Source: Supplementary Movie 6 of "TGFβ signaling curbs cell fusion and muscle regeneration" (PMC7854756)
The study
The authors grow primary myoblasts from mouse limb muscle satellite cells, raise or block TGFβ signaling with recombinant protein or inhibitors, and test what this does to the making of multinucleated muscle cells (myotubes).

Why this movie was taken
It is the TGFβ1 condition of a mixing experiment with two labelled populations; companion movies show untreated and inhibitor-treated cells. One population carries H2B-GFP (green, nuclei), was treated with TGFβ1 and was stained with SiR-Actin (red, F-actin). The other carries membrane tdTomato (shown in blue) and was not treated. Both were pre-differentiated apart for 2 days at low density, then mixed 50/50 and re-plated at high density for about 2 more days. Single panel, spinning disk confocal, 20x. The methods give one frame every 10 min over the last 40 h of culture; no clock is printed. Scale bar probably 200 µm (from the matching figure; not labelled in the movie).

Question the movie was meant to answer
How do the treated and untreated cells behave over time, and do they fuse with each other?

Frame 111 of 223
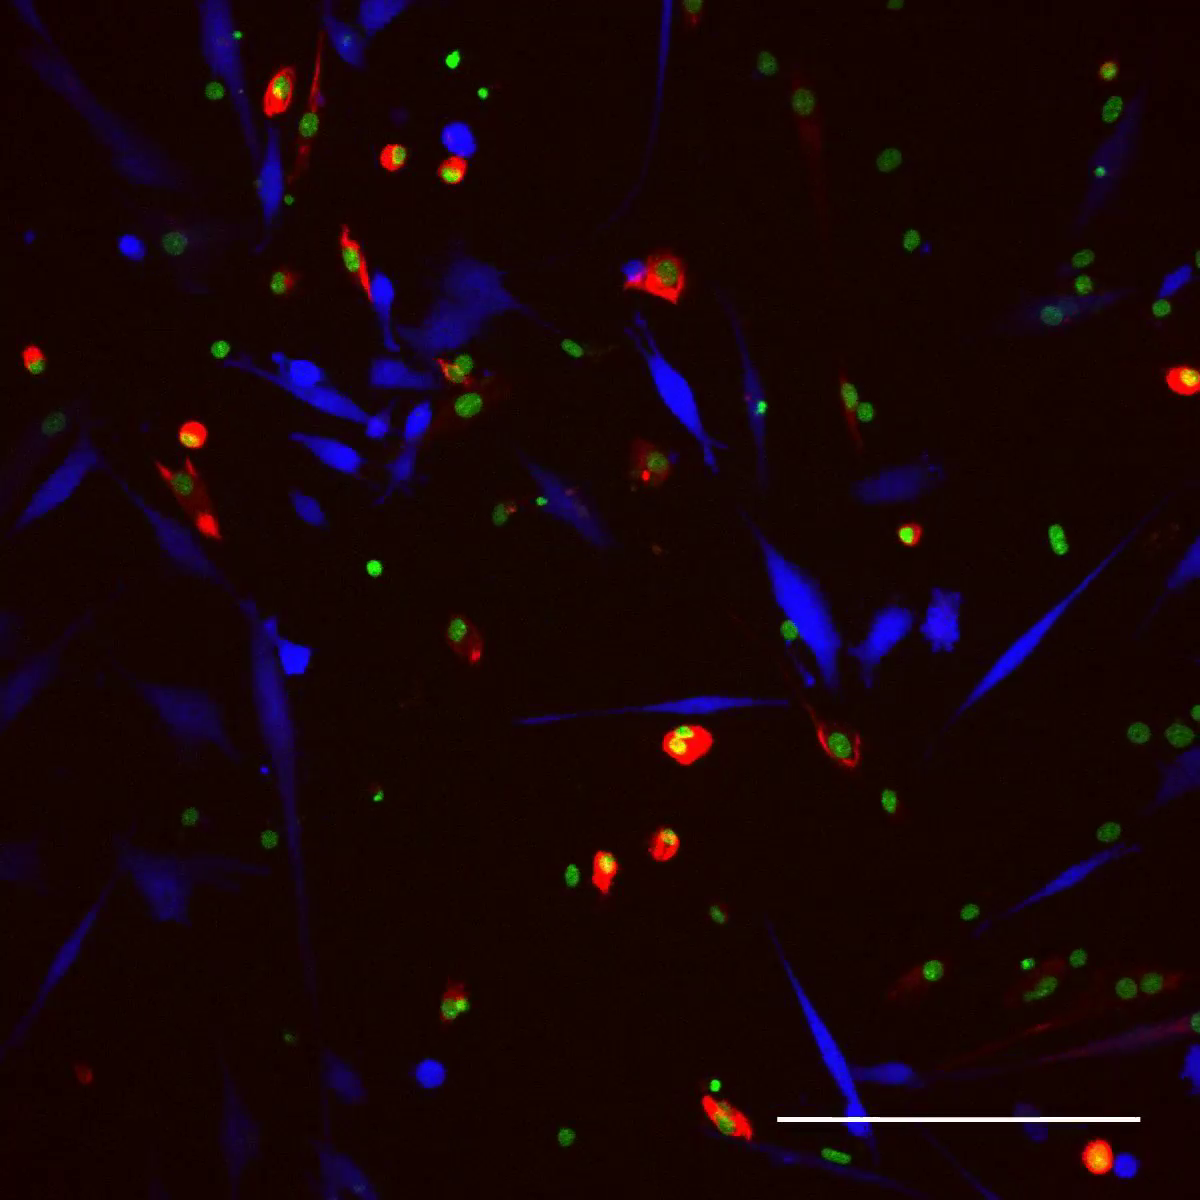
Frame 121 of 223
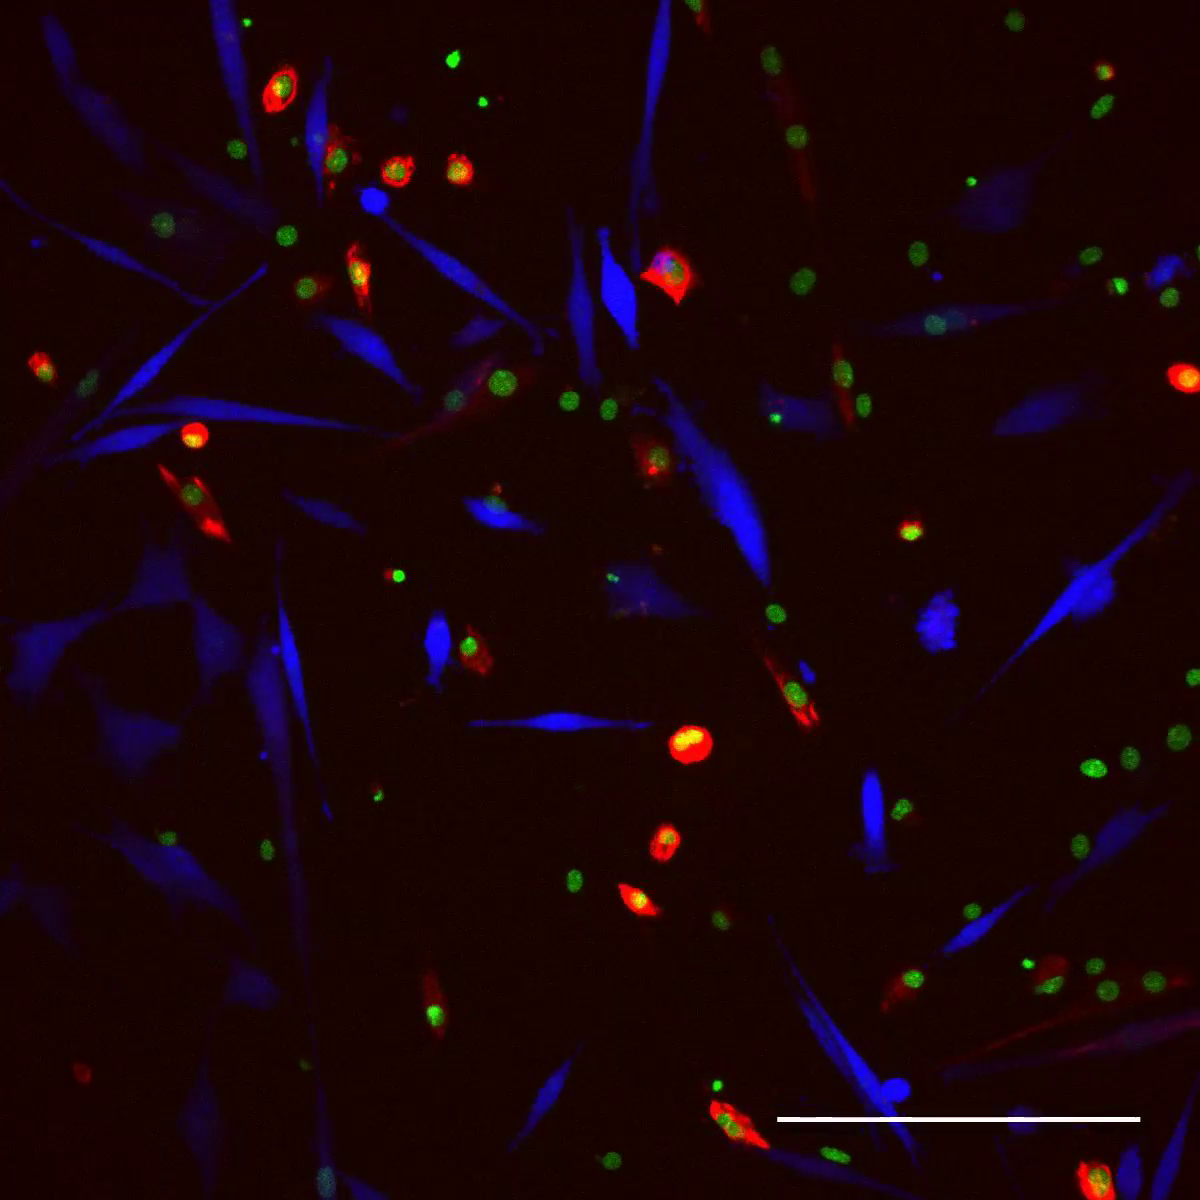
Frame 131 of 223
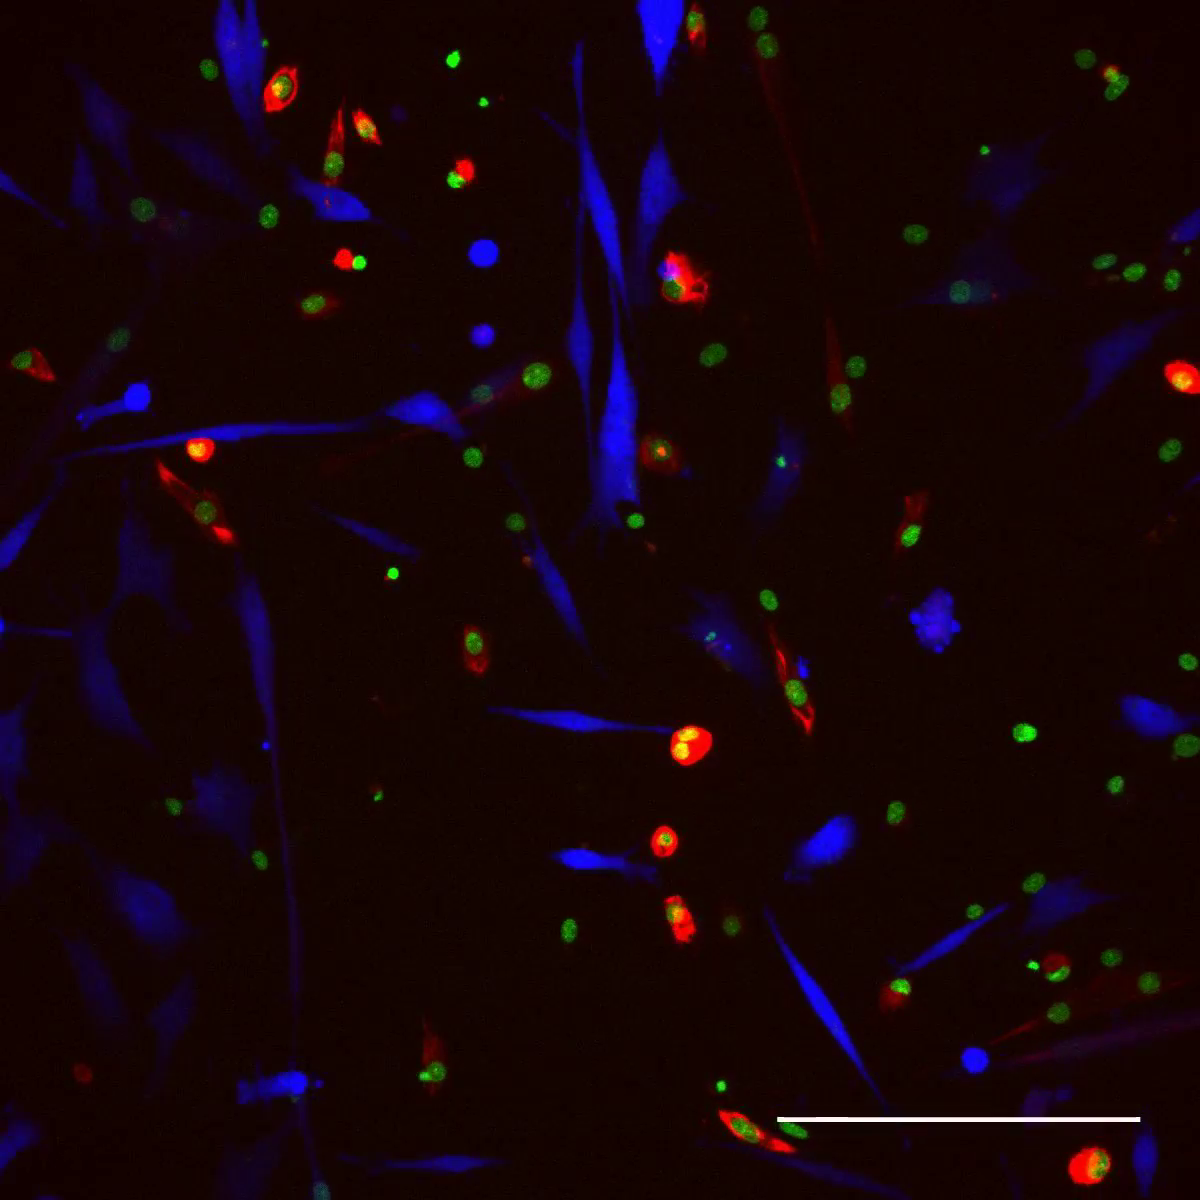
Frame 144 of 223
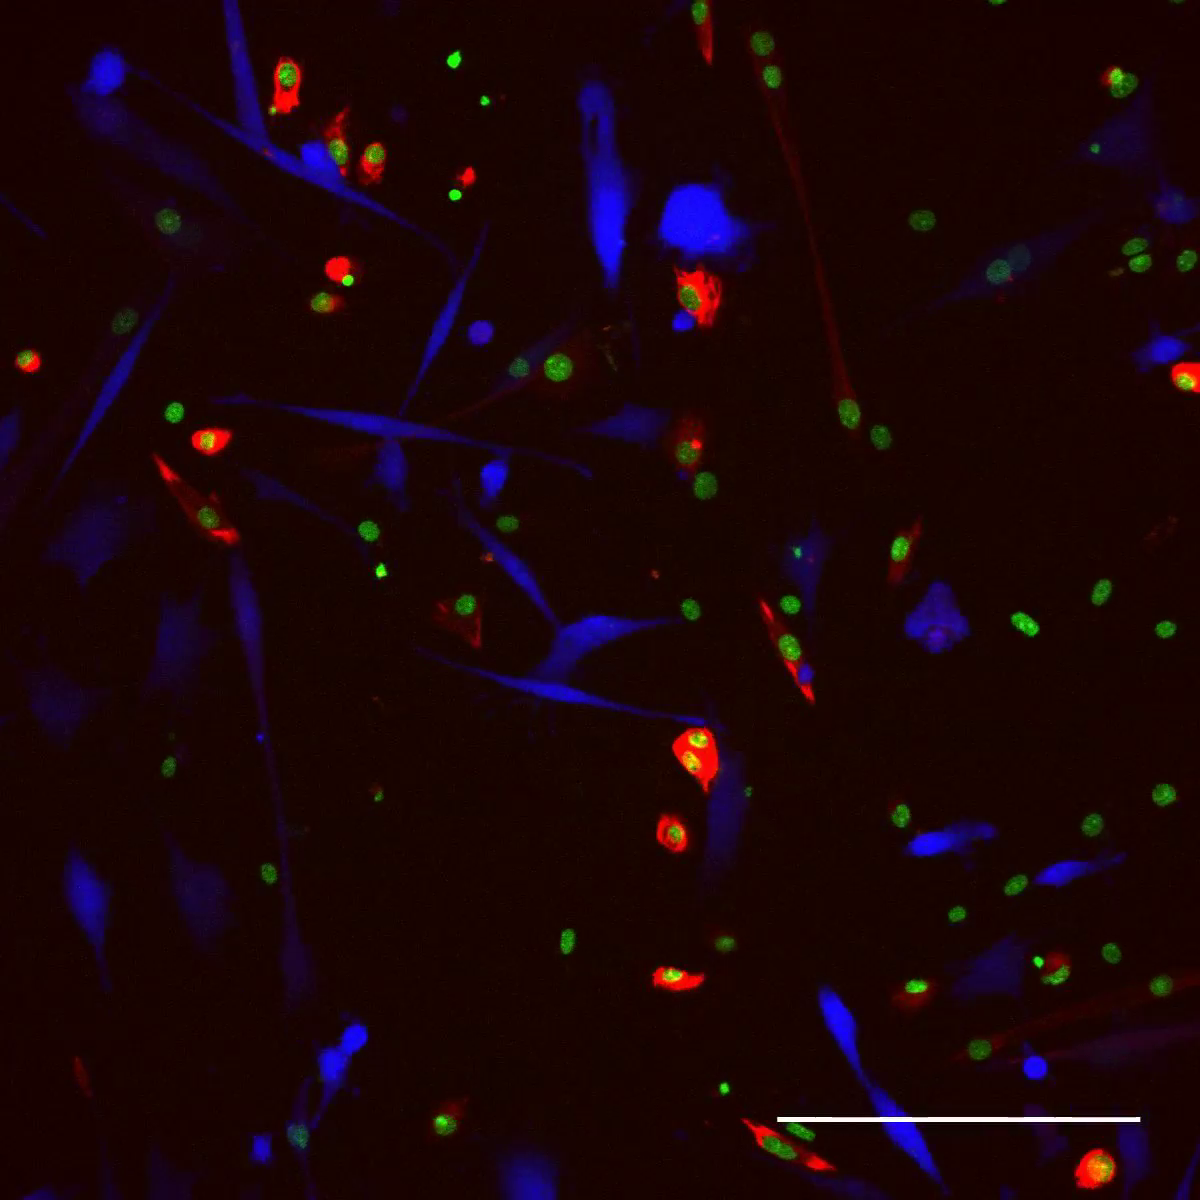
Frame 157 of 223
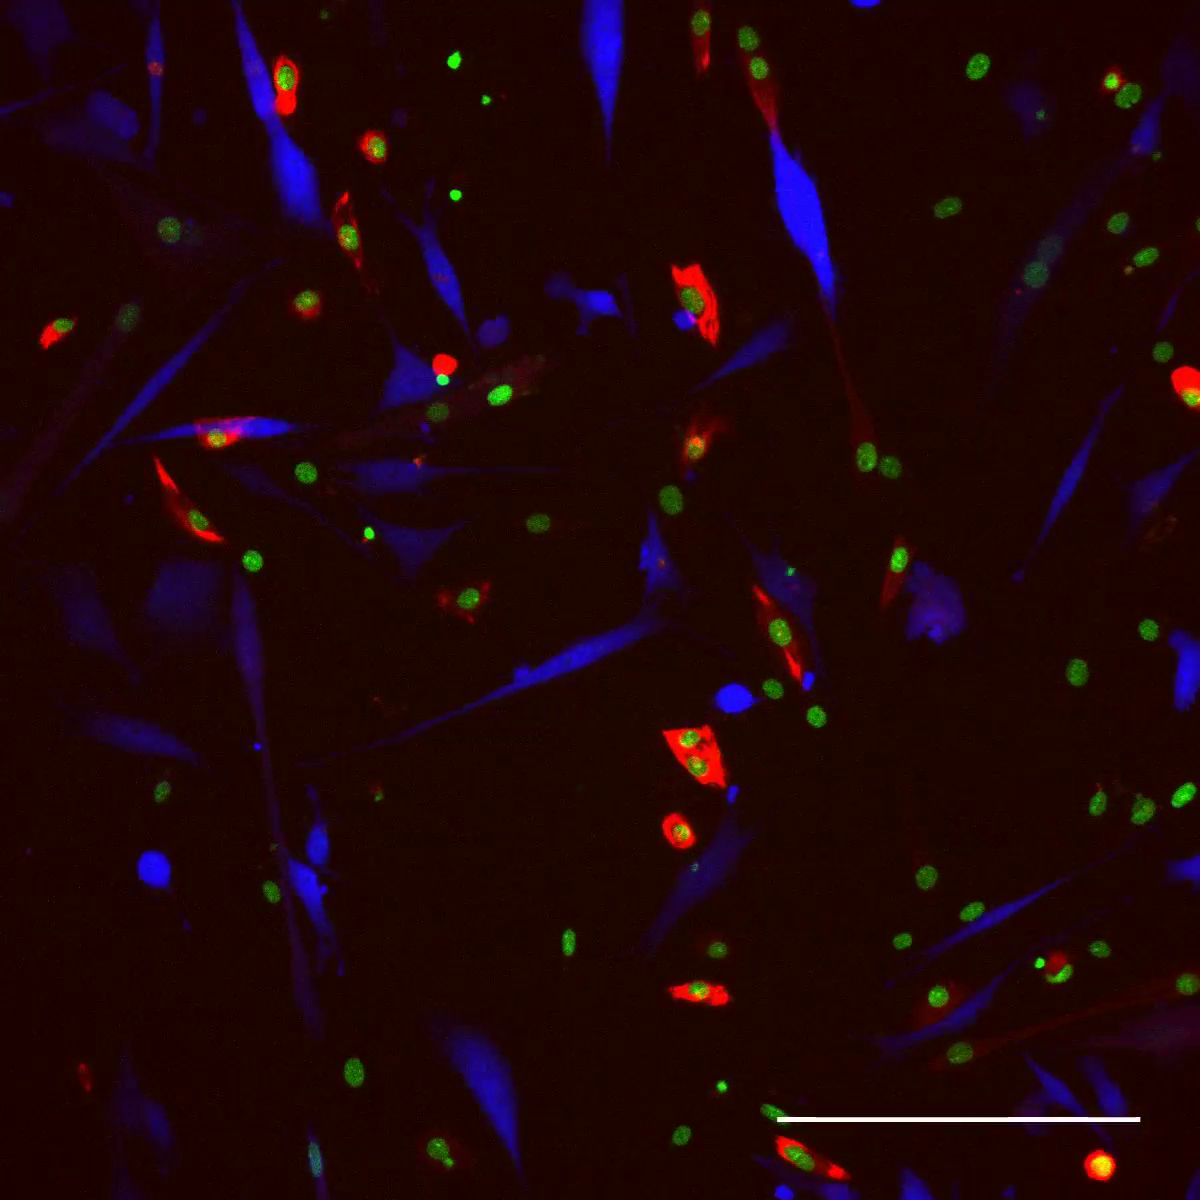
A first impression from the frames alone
A mixed-label binucleate cell enters mitosis with both nuclei on one plate and divides into two mononucleate mixed cells. Seen: two H2B-GFP nuclei of unequal brightness travel together for about 13 h inside one tdTomato cell. They condense together, one chromatin bar lies in a rounded cell (frame 187), and two dim daughters re-spread, each with one nucleus. Known: nuclei in mature myotubes normally do not re-enter mitosis. Inference: a cycling cell fused, or was made binucleate, before cell-cycle exit, so the two genomes may have been pooled. The unequal brightness argues against sister nuclei from failed cytokinesis, though focus could contribute. This would add tetraploid, dual-label mononucleate cells and bias fusion counts. TGFβ1 might favour it by delaying cell-cycle exit, but that is a guess.

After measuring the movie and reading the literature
Two-nucleus mixed muscle cell divides into single-nucleus daughters
One cell in a differentiating mouse muscle culture, carrying the labels of both mixed populations and two unequal nuclei, condensed both nuclei together, gathered their chromosomes on one plate and split into two single-nucleus daughters of nearly equal brightness.

A muscle cell that has fused is expected to have left the cell cycle. In this movie one small cell carrying both population labels divides instead. It is one event, found in 1 of 3 movies.

What cannot be tested comes first. The merger was not filmed: the cell enters from the right edge with both nuclei. DNA content, depth and cell type are not recorded.

What is seen. A dim tdTomato spindle holds a bright and a faint H2B-GFP nucleus. For 12 h they stay about 25 px apart while the cell travels some 650 px. At frame 186 both condense as separate blocks; at 187 one bar lies in a rounded cell; at 188 two bars; at 189 two round masses; then two spread, single-nucleus daughters, one followed to the end.

Do both genomes enter the plate? The nuclei hold about 36k and 20k units; the condensed pair 51.7k; the telophase masses 25.1k and 25.3k, and this total of about 50k holds at six thresholds. Against it, the plate and anaphase read only 39k, close to the bright nucleus alone. Since the same chromatin reads 50k one frame later and nothing is left beside the plate, I treat 39k as a single-plane effect, without a second mitosis to calibrate it. Later daughters differ by up to about 20%.

Origin. Sisters from failed cytokinesis should match, as the telophase masses do. These nuclei do not: the faint core starts at 0.33 of the bright one and rises to 0.46 (0.43 to 0.56 by whole nucleus), and it is as sharp as its partner, so focus does not explain it. Uptake of H2B-GFP by a nucleus of tdTomato origin fits best. Doubling of area and GFP is weaker evidence, because the whole population also brightens about 1.5-fold; tetraploidy is inferred.

Recurrence. Two finders that recover this event found no other here or in the untreated and ITD-1 companions, where nuclei in tdTomato surroundings are common (uncurated sightings). No rate or TGFb1 effect can be claimed, and the cell may be a cycling non-muscle contaminant.

In print. Fig. 6 and Supplementary Fig. 7b show and mark fusion or contact, not division; text and review file passages do not mention it. The process is known: it is reviewed in PMC7084716, and immortalized human myoblasts give proliferating dual-label hybrids in PMC7281535. What is left as new is one filmed case in an unselected primary mouse culture. Two histone colours, z-stacks, DNA content, myogenin and counts over many fields would decide.

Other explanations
1. Failed cytokinesis of an H2B-GFP cell that acquired tdTomato membrane (~10%). For: such binucleate cells can also divide on one plate; fusion was off screen. Against: filmed sister masses are within 1% at telophase, whereas these nuclei start at 0.33-0.43 and converge.
2. Overlapping cells, only one dividing (~3%). For: plate reads 39.2k, near one nucleus. Against: both condense at fr 186, none is left behind at 187-189, daughters total ~50k at six thresholds.
3. Faintness is only focus (~3%). For: single plane. Against: edge sharpness and texture equal to or better than the bright nucleus.
4. The cell is a cycling contaminant (fibroblast-like or other) that fused, not a committed myocyte: about 40%, not excluded; compatible with fusion.
5. Death or pyknosis (<1%): daughters re-spread and one persists to the end.

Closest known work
PMC7281535 (opened) is nearest: two immortalized human myoblast lines (CDK4/hTERT; CFP and tdTomato) fuse spontaneously and yield proliferating mononucleate dual-label 3N-4N hybrids. Same: myoblast fusion, then mitosis merging genomes. Differs: immortalized, drug-selected clones; no filmed first mitosis in the parts read.
PMC7084716 (opened): review of heterokaryon-to-synkaryon transition, including bipolar and tripolar mitoses in marrow-derived hepatocytes and time-lapse of a tripolar HeLa hybrid. Same process, other cells.
PMC6095493 (opened): histone H1 exchange between nuclei of Aspergillus heterokaryons; analogy for the faint nucleus gaining GFP, in a fungus.
PMC8693863 (not opened, abstract only): ERK inhibition and primary myoblast fusion.
Left as new: one filmed binucleate-to-two-mononucleate division in an unselected primary mouse muscle culture in differentiation medium.

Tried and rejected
Fusion event: off screen. Segmentation at fr 104-112 discarded. Loose division finder: mostly touching nuclei; tighter finders kept only the target. Movie 7 candidates (fr 27 and fr 184) rejected: no split into two cells; two separate nuclei in a tdTomato myotube. GFP doubling as proof of S phase rejected, as the population drifts too. Defocus as the cause of faintness rejected. TGFb1 effect untestable with one event. A per-cell denominator was not obtained (a check gives sightings only).

